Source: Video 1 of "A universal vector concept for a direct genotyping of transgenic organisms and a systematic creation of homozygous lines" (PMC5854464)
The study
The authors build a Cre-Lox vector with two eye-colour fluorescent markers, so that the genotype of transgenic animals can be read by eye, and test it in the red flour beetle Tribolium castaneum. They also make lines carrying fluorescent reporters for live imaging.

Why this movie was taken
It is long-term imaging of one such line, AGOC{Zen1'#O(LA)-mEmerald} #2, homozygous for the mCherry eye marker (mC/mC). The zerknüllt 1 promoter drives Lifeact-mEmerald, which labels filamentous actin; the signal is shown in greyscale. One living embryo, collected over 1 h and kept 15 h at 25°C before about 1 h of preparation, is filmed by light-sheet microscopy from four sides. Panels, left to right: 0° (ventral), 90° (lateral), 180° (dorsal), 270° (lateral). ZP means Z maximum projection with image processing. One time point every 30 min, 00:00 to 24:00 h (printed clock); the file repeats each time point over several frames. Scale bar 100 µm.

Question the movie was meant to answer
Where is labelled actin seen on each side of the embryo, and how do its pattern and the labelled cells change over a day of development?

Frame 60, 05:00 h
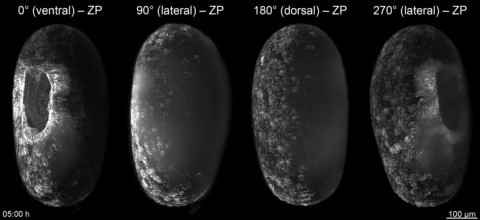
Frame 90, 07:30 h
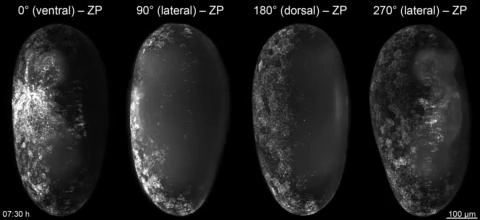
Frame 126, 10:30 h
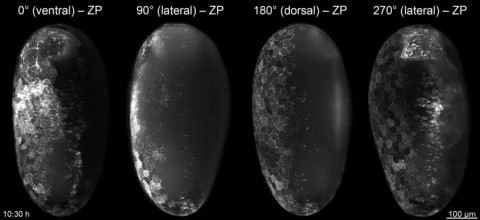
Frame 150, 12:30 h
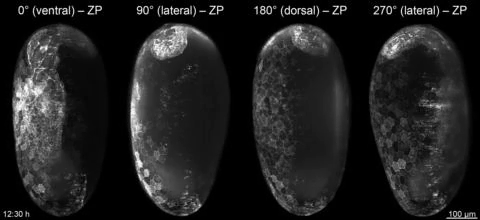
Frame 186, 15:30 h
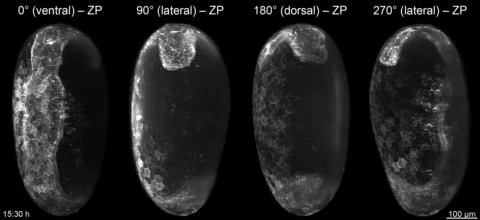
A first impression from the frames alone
A chain of Lifeact-bright spots runs backward beside the germband and rounds its hind end before the tail surfaces. Seen: after the serosal window nears closure, small bright spots appear along both germband margins. By 08:30–09:30 they form a nearly single-file arc that reaches farther back at each time point. They surround the posterior deep mass at 11:00–13:00 and largely vanish there when the tail comes to the surface at 13:30–14:00, while mid-flank spots in the 270° view last until about 18:30. The background does not explain them. Inference: they could be motile cells, actin-rich protrusions of a free amnion or germband margin on the yolk, extruded cells, or yolk-associated actin. Main alternative: many spots are drawn out horizontally, probably along the light-sheet axis, so yolk droplets may be breaking the image of one continuous bright margin into glints. Loss of the spots as the tissue surfaces fits either reading.

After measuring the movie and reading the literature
Apparent moving specks show no backward travel
Bright specks that seem to run backward beside a beetle embryo show no measurable backward travel: a third to a half stay in the same place for half an hour while others light up or go dark, which probably reflects uneven light-sheet lighting, though that cause was not proved.

The cause of these specks is not established. Their depth could not be measured (the cross-view test failed along with its control), and a direct test of the lighting explanation gave a mixed answer.

After the serosa closes, the beetle germband lengthens and its tail passes round the hind end of the egg. The reader saw bright specks beside the germband that seemed to run backward and ring the tail. In this one Zen1 embryo they are present: on the 0° flank they rise from 6 at 06:30 to 24 at 09:00, and a posterior group appears at 10:30-13:00. The backward run is stepwise. The group's middle barely moves until 10:00, then posterior sites appear while anterior ones fade.

I asked where each speck is half an hour later. On the 0° flank 46 of 91 are in the same place, against 8 by chance; no backward shift exceeds chance in any of seven windows. In 270°, 39 of 124 and 67 of 176 stay. During the backward step itself only 15 of 56 stay, still above chance. Half to three-quarters in each window are not refound, so fast movement or turnover is possible for them. The claim is limited to this: no backward travel is detected, and a third to a half persist in place over most windows.

Why might visibility shift? Fine contrast is three to seven times weaker on the far side in all four views, so surface label there is poorly lit. The clearer germband could let light reach it. If so, the diffuse surround should brighten when a speck appears. It did at 22 of 30 flank and 12 of 19 posterior sites in 0°, but only 40 of 88 in 270°. A later paper reports that shadowing leaves serosa nuclei weakly recognisable in such views, which is the same kind of problem but not this pattern.

Yolk breaking up a bright margin remains possible: specks are stretched sideways in 270° though round at the 0° posterior. ARP5 #2 shows a brief, similar posterior ring by eye; ARP5 #1 does not, and neither shows the flank chain. All three lines carry Lifeact, so sequential actin build-up at fixed sites is not excluded.

Figure 4A shows specks at 08:00 without comment; the passages read do not discuss them. I judge an optical effect on near-stationary label most likely, and the interest low.

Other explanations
(1) Yolk glints of one continuous bright margin, about 25%. For: horizontal elongation in 270° and slightly on the 0° flank; spots lie beside the deep blurred mass; fixed refractive windows would also give zero displacement. Against: posterior 0° spots are round, and ARP5 margins look like smooth bands. Untested: unprojected planes.

(2) Local actin accumulation at stationary serosa or yolk cortex as the margin passes, about 17%. For: sites brighten and fade in turn; at new 270° sites the speck brightens without a rise in its surround in 48/88. Against: nothing separates actin from illumination here.

(3) Motile cells or protrusions, about 7%. Against: no backward excess. Not excluded for the unmatched 50-76%, which may move far or turn over within 30 min, nor during the 10:00-11:30 step, where only 15/56 stayed.

(4) Compression, projection processing or sampling, about 3%. A blank far-flank band shows no spots; the moving head lobe is less sticky, though still above background (0.19 v 0.08). What 'image processing' in ZP includes is unknown.

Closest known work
PMC13569860 (opened at search terms), the nearest: four-direction Tribolium light-sheet imaging, stating that shadowing hides parts of the germband and leaves serosa nuclei only weakly recognisable in unfused projections. Same kind of optical problem; no speck chain in the passages read. Left as new: only the description of specks with no backward travel in one embryo.

PMC6047830 (opened): cells move round the germband edge, and the germband rotates within the serosa. No actin specks in the passages read.

PMC4786423 (opened at terms): static serosal cells late in development; amnion rim; signal loss with single-sided illumination. Later stage.

PMC7645651 (opened at terms): Lifeact during serosa closure. Earlier stage.

PMC12705995 (opened at terms): similar datasets, nothing on specks in the passages returned.

PMC11274815 (search result only): zen1 dose and serosal features.

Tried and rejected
Cross-view matching by position along the egg failed for the spots and for the head-lobe control, so it counts for nothing. Image correlation between time points was dropped because an empty region scored 0.84. ARP5 automated counts were confounded by round bodies and noise; stationarity there is only suggestive (180° line: 0.56 at zero and 0.44 at +2 px, n=9; 90° only 0.19, n=42). My first version said specks 'mostly stay in place'; this was too strong, since only 26-51% per window are matched. The brightness test of the illumination idea came out mixed, 22/30, 12/19 and 40/88.

